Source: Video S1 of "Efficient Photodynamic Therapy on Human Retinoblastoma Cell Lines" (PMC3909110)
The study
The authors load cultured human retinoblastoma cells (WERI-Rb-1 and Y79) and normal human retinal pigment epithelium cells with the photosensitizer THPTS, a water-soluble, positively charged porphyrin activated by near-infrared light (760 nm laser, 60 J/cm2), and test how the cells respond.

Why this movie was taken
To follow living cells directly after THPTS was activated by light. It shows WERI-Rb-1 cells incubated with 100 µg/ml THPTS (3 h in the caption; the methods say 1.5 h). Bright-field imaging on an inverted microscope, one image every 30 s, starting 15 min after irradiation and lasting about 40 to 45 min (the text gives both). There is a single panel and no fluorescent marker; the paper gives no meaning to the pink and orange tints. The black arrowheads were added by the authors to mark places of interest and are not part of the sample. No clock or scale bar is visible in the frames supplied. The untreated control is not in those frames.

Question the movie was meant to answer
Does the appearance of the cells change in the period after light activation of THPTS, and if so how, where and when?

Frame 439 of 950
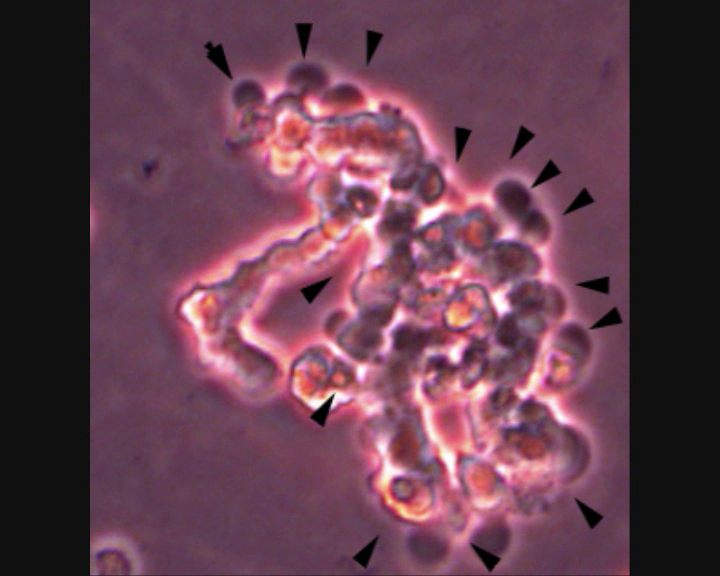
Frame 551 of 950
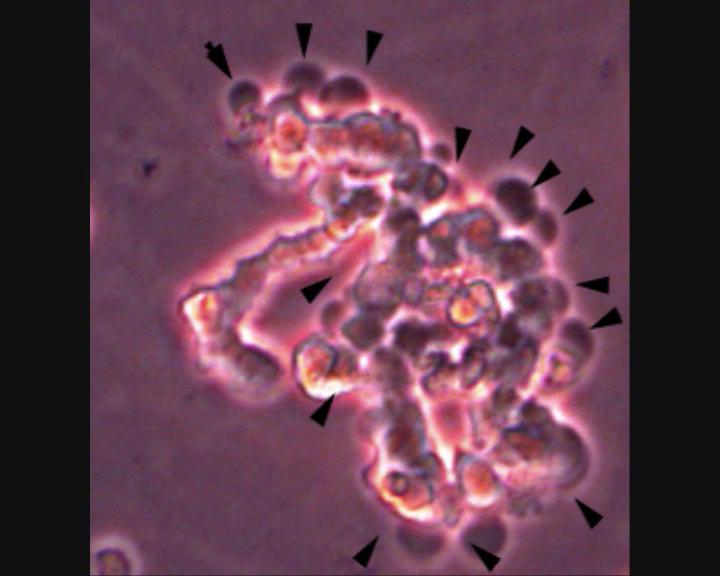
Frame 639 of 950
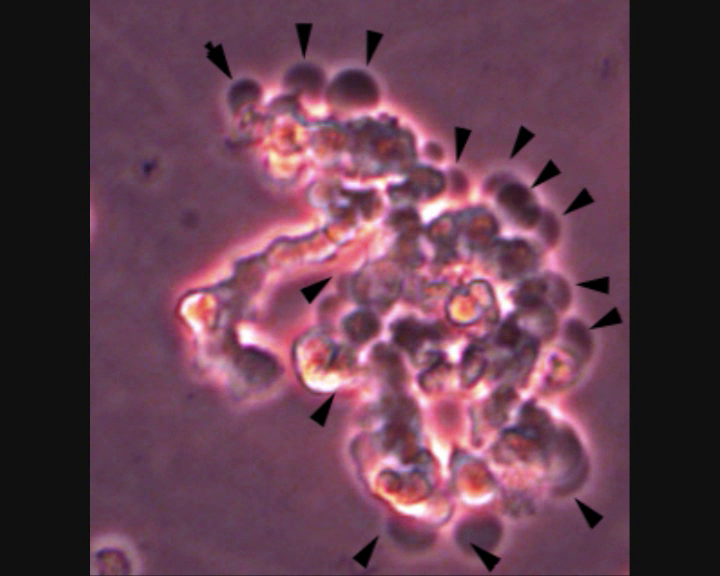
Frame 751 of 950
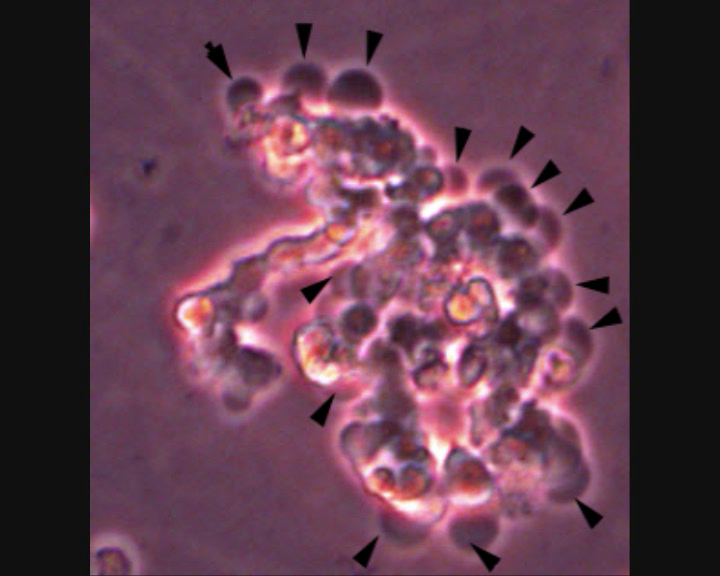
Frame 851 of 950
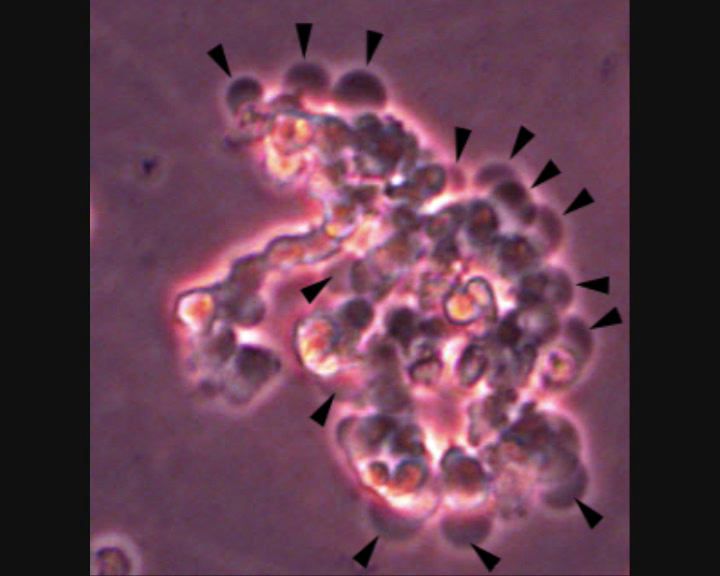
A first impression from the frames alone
A neck cell switches from refractile to dark and granular in one exposure as its bleb jumps in size. Seen: the body is smooth and bright at frame 583 and dark and granular by 608, and it never recovers. My earlier frame-by-frame note places the change in a single exposure (about frame 601), with a simultaneous increase in bleb outline. Most other changes take minutes. Inference: this is a threshold event. The cortex or a membrane barrier may give way, driving cytosol into the bleb or letting water in, while the bleb membrane stays sealed because it remains dark and sharp-edged. A body that permeabilises while its bleb does not would be unusual. Rotation or slipping of the cell could contribute.

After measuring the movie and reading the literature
Dying cell dims suddenly; its bleb stops enlarging
In one retinoblastoma cell after light treatment, the body dimmed within a single 30-second exposure while its surface bubble lurched outward, and the bubble then stopped enlarging within about two exposures; this may be the body giving way, but no dye tested that.

The tests that would settle this, a dye-exclusion stain, a cytosolic dye and a z-stack, do not exist for this movie, and what follows is one event in one cell.

That cell sits in the neck of the cluster with a dark dome on its free side. Between the exposures beginning at frames 589 and 601 its body fell from 107 to 92 grey levels, having lost at most 2.5 per exposure before. Neighbours and background held steady. All 37 of the largest window falls in the aggregate belong to this cell and this exposure, so lamp, drift and focus are out.

The dome moved at the same moment. Its apex advanced 3.5 px, against 0.9 on average and 2.2 at most in the twelve exposures before. Within two further exposures the apex and the width became stationary and remained so to the end. The next dome did not move. Two of the first reader's words fail: the radius hardly changed, so the dome was shifted rather than inflated, and texture strength fell slightly, so 'granular' describes a changed pattern only. Nor did everything stop: the dome crept sideways and its darkest area went on increasing.

My leading account is that the body lost integrity, pushed the dome out once, and lost the drive for enlargement. Lytic cells elsewhere show steep mass loss at rupture after persisting blebs, and photoimmunotherapy cells bleb and burst within minutes. But the source's Figure 7 has an isolated cell already dark and granular at the start whose bleb is much larger at the end. A dark body is therefore not proof that drive has gone. I put the account at about 45%.

Rolling or slipping is the strongest rival. In-plane rotation fails a test that recovers a synthetic turn, yet sideways movement and displaced reddish material leave an out-of-plane roll open. Cytosol squeezed into the dome without a leak is also open. The dome's persistent darkness permits a sealed compartment but does not show one.

The paper reports blebbing and infers apoptosis; its Figure 7B contains this cell's end state without comment. Sudden lytic change after blebbing is a known kind. What is left is the tight timing of dimming, dome advance and arrest. If dye entered the body but not the dome, sealing would be supported; if it entered neither, ejection or rolling would be favoured.

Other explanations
Cell roll, slip or release from a neighbour: about 28%. For: dome moves sideways and goes on creeping; reddish material lies lower and further right afterwards; some patches match at 1-2 px shifts. Against: in-plane rotation gives no better match (best 0 degrees, NCC 0.886; adjacent steps 0.991 and 0.984), while a synthetic 20 degree turn is recovered at 0.9999. Out-of-plane roll is untested.
Cytosol driven into the bleb without leak: about 22%. For: body's edge recedes about 4 px over several exposures (112 to 116) as the dome advances; dome stays dense. Against: no radius jump.
Focus, lamp, drift or editing artefact: about 3%; references and registration are flat.
Ordinary apoptotic blebbing alone, as the authors state: about 2%; it does not predict the one-step dimming. Lysis following apoptosis remains compatible with the main explanation.

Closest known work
Nearest: PMC6994697 (opened, passages): label-free phase time-lapse of lytic death, persisting large blebs, swelling, then a steep mass fall at rupture. Same kind of abrupt change; differs in drugs and cells, with quantitative phase and PI. Left as new: only the timing of bleb advance and arrest relative to dimming, in one cell.
PMC5732807 (opened, passages): near-infrared photoimmunotherapy cells swell, bleb and rupture within minutes; differs in membrane-bound photoabsorber and in whole-cell rupture.
PMC10987646 (opened, passages): ferroptotic macrophages; wild type lose balloons by 5 h, Ninj1-/- keep them. Related in bleb persistence; does not show a body failing while a bleb stays dense.
PMC8293990 (opened, passages): blebbing and permeabilisation respond differently to cytoskeletal stabilisers in pyroptosis; population data.
PMC4284736 (opened, search words not found): photodynamic necrosis; not informative here.

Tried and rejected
Lamp, drift, focus; in-plane rotation with synthetic control; texture increase; radius jump; sister events. My first wording that the dome simply 'stopped' was too wide: apex and width stop, sideways creep and thresholded area do not. Early width values (439-477) are edge-finding failures and are not used; they inflate the width scatter. Checks failed and give no evidence. Searches on bleb sealing gave no direct match, which is weak evidence from titles and abstracts.

